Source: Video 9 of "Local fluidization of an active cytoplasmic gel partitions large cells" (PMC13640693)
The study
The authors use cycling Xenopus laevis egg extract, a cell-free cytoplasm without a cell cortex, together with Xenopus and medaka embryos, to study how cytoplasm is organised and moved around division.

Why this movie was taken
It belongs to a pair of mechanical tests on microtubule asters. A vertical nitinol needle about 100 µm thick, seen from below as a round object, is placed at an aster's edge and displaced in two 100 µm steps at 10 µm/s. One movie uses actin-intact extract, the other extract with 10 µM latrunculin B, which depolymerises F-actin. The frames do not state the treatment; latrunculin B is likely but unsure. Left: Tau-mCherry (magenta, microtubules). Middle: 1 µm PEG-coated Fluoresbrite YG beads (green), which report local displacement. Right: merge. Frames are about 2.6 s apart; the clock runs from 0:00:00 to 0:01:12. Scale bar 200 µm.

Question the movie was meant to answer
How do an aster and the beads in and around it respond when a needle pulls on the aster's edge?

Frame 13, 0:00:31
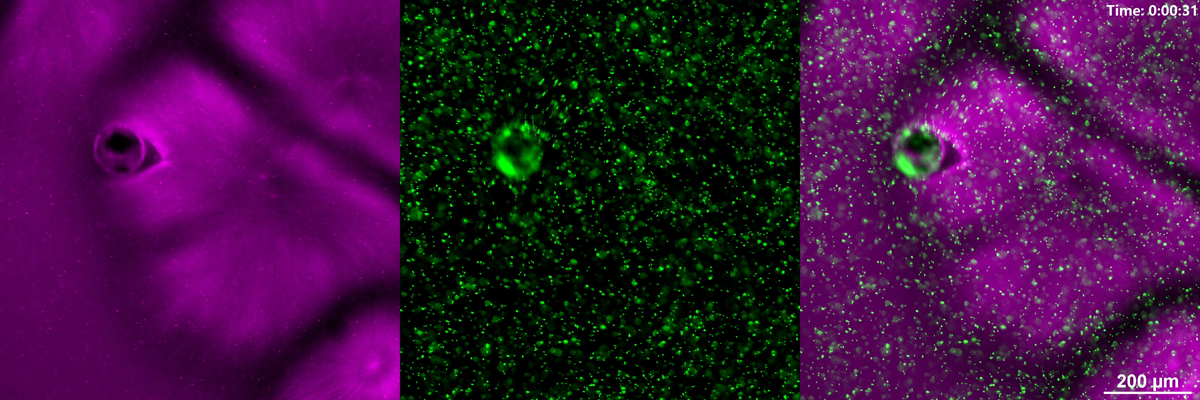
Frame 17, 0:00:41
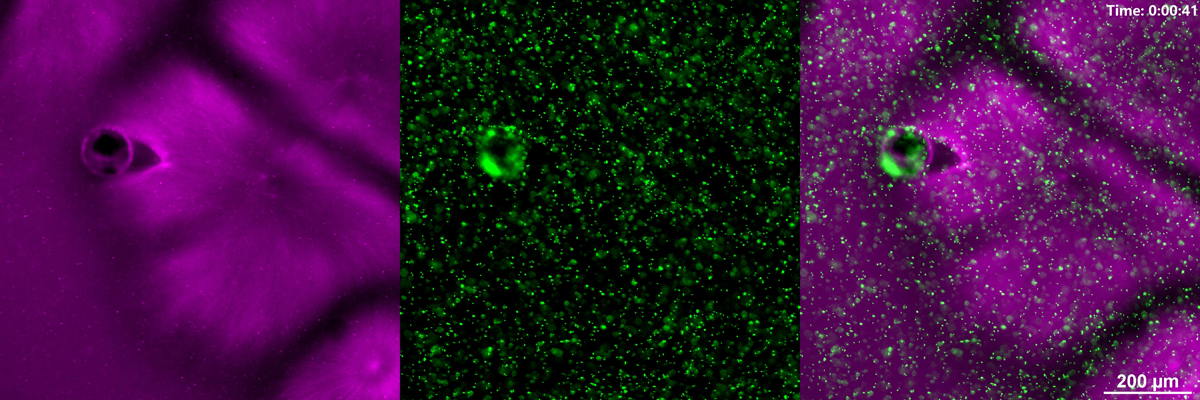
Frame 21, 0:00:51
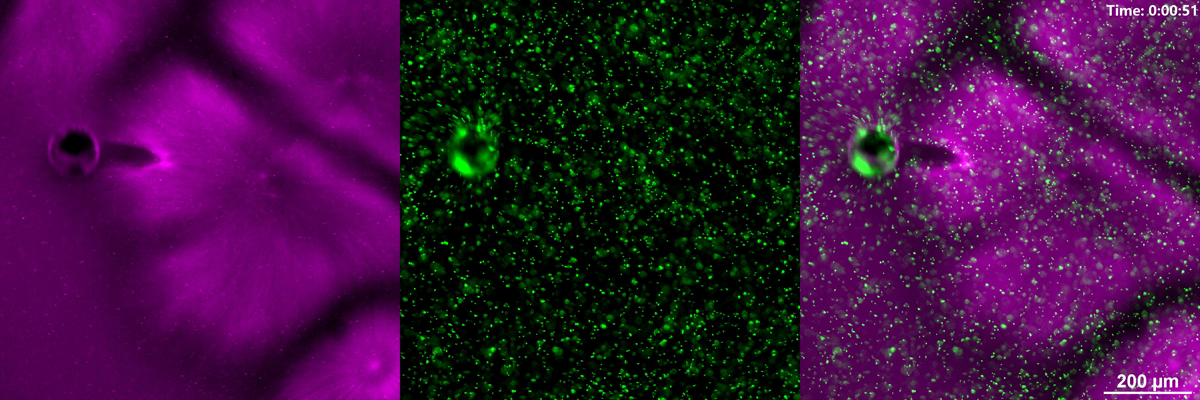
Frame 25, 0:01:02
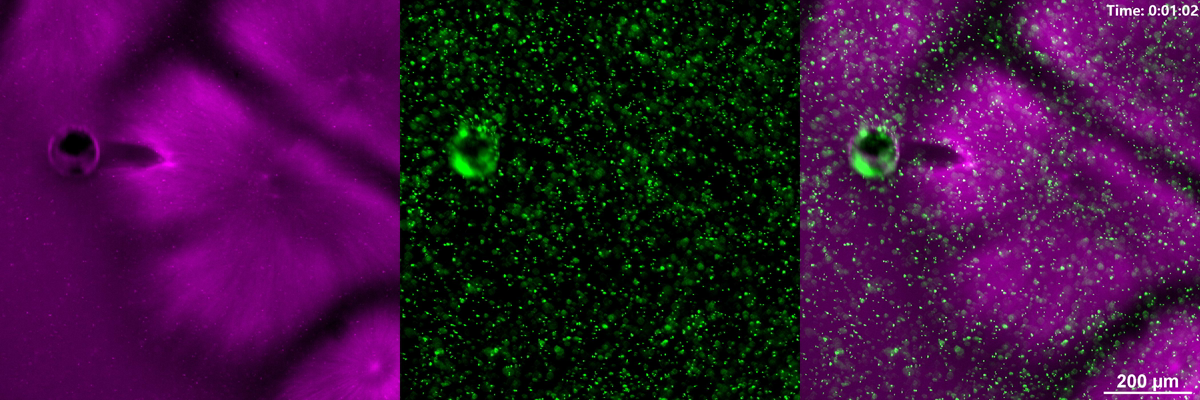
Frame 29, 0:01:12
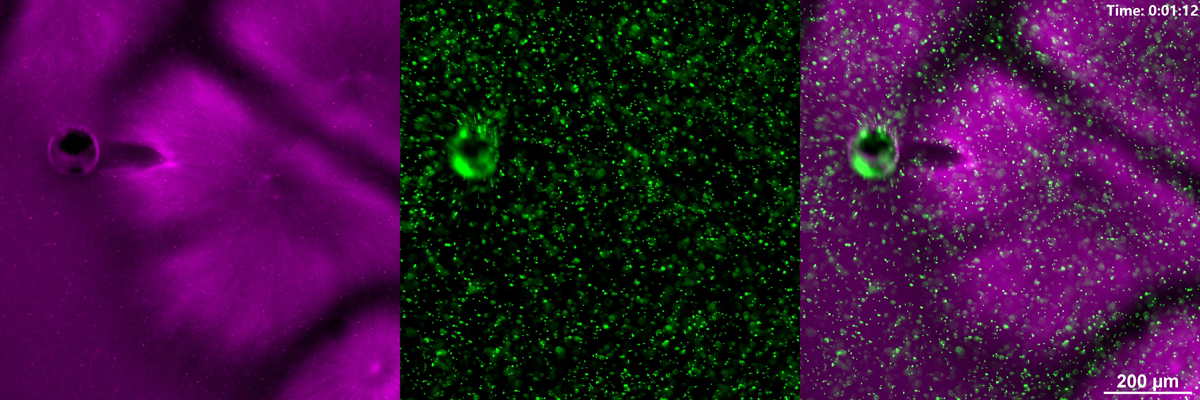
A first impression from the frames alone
The gap may hold cytosol filtered through the aster network. Seen: the gap lacks most beads and is much dimmer than the aster, yet keeps some Tau signal and is not as black as the darkest part of the needle image. Established: a porous gel pulled open can draw in its fluid phase while its mesh holds back filaments, organelles and large particles. Inference: soluble Tau-mCherry and cytosol may have entered while microtubules, organelles and 1 µm beads stayed behind. This poroelastic separation would explain how a gap can open without a fluid-free void and why it does not refill with normal cytoplasm. Out-of-focus signal above or below the gap is a serious alternative.

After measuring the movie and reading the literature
What fills the slot behind the needle?
In one movie, a needle pulled away from a microtubule aster left a slot nearly free of beads and dim in the microtubule marker, but nothing in the movie shows that cytosol was filtered into it.

First, what is missing: the movie has no sized soluble tracer, organelle dye or depth stack, so filtration cannot be tested directly, and Figure 5 could not be opened. The one partial test available did not favour it.

The slot is real, in 1 of 1 movie of this condition. As the needle makes two steps of about 97 µm, a wedge opens behind it from about frame 11 and becomes a slot roughly 50-60 µm wide that stays open while the needle rests. The whole slot holds 6.1-6.7 grey levels of bead light against 21-22 in equal windows elsewhere; bead counts in a smaller masked core were mixed. Extract just as dim in Tau keeps its beads.

The filtration idea leans on residual Tau, which cannot carry it. Tau in the tip half is about 50, above the blackest needle pixels, but almost half the opaque needle disc reads 45 or more. Bead-bearing bands between asters are as dim, and both halves of the slot have nearly the same Tau although only one is bead-free. Imaging is widefield by default. In the partner movie a patch behind the needle lacks beads but has aster-level Tau: out-of-focus light or dense bead-poor aster, the movie cannot say which. That also means bead loss is not unique to this slot.

If fluid drained from the neighbouring aster, that aster should shrink as the slot grows. Bead tracking over the second step gave a 2.1% loss right of the tip, but gains of 7.9% and 4.3% in the flanks, the latter not distinct from zero. The method recovers imposed shrinkage of 2-10%. Flow out of the plane is unseen.

The nearest paper bounds extract pores at about 100 nm. Its viscosity and stiffness with 10 µm/s and 50 µm give a poroelastic Péclet number near 30: fluid should move with the network. Drainage would need pores near half a micrometre; actin loss may open the mesh, but this is unmeasured.

By elimination I favour water-based liquid, perhaps entering along the needle, glass or droplet top. Oil remains possible because droplets lie under it. One vesicle-poor pocket in a movie matching latrunculin Video 4 shows that clear cytosol can form without a needle.

The paper reports the fracture; the passages I searched do not address the filling. The partner movie lacks a Tau-dark slot, as the authors' account predicts, but treatment here is inferred. Slot confirmed, filling undetermined, filtration through the aster about 0.12.

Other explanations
1. Out-of-focus Tau over a slot of unknown content. For: widefield; in the partner movie a bead-free patch behind the needle (green 0.1 at x92-100) has Tau 126, so Tau and bead content dissociate, although a dense bead-poor aster region would look the same. Likely to supply much of the residual Tau, 0.6 (overlaps with the others).
2. Cytosol entering along the needle, glass or droplet top, or from a pre-existing organelle-poor layer. For: needs no mesh flow or aster shrinkage; bead diffusion is slow (0.5 µm beads 0.03-0.09 µm²/s), so a bead-poor pocket would last. Against: no depth data. 0.38.
3. Mineral oil carried in by the needle. For: droplets lie under light mineral oil; oil would exclude beads and Tau and could refract a bright rim. Against (inference): a capillary cost of order 100 Pa or more unless a film already coats the needle. The rim predates the pull (frames 1-9), which is neutral. 0.25.
4. Vapour or true void: under 0.05.

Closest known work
PMC7759381 (opened), nearest: moving asters in frog egg extract carry released fluorescein; the authors suspect flow of sol through the aster gel, call the regime poroelastic and bound pore size at about 100 nm. Same: system and fluid-through-aster concept. Different: no needle, no slot. Left as new: only the question of what fills a torn slot.
PMC13008352 (opened): poroelastic flow in living cells under indentation and pipette pressure; small cells, no fracture.
PMC9941065 (opened): chemical, not mechanical, separation of cytosol from cytomatrix.
PMC6018151 (abstract only): contracting actomyosin sheets expel fluid; no aster.
No paper on filtered cytosol in a needle wake was found.

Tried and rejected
Tau as a test of filling: rejected, because the needle disc and bead-bearing bands give similar values. Refilling by soluble Tau: not seen (57→48), but a pocket already at equilibrium would show no rise either. Bead counts in a Tau-masked core: underpowered and mixed, so a whole-slot window was added. Bead exclusion as a sign specific to this slot: weakened by the partner's bead-poor patch (2.4-5.5 green, fraction 0.005-0.032 at frames 22-27, but 12.1 and 0.25 at frame 20). Aster compaction: mixed and small; the 9-21 interval right of the tip is too noisy to use (+27% [0, 58]). Bleaching is small: frame mean 95.6→92.5.

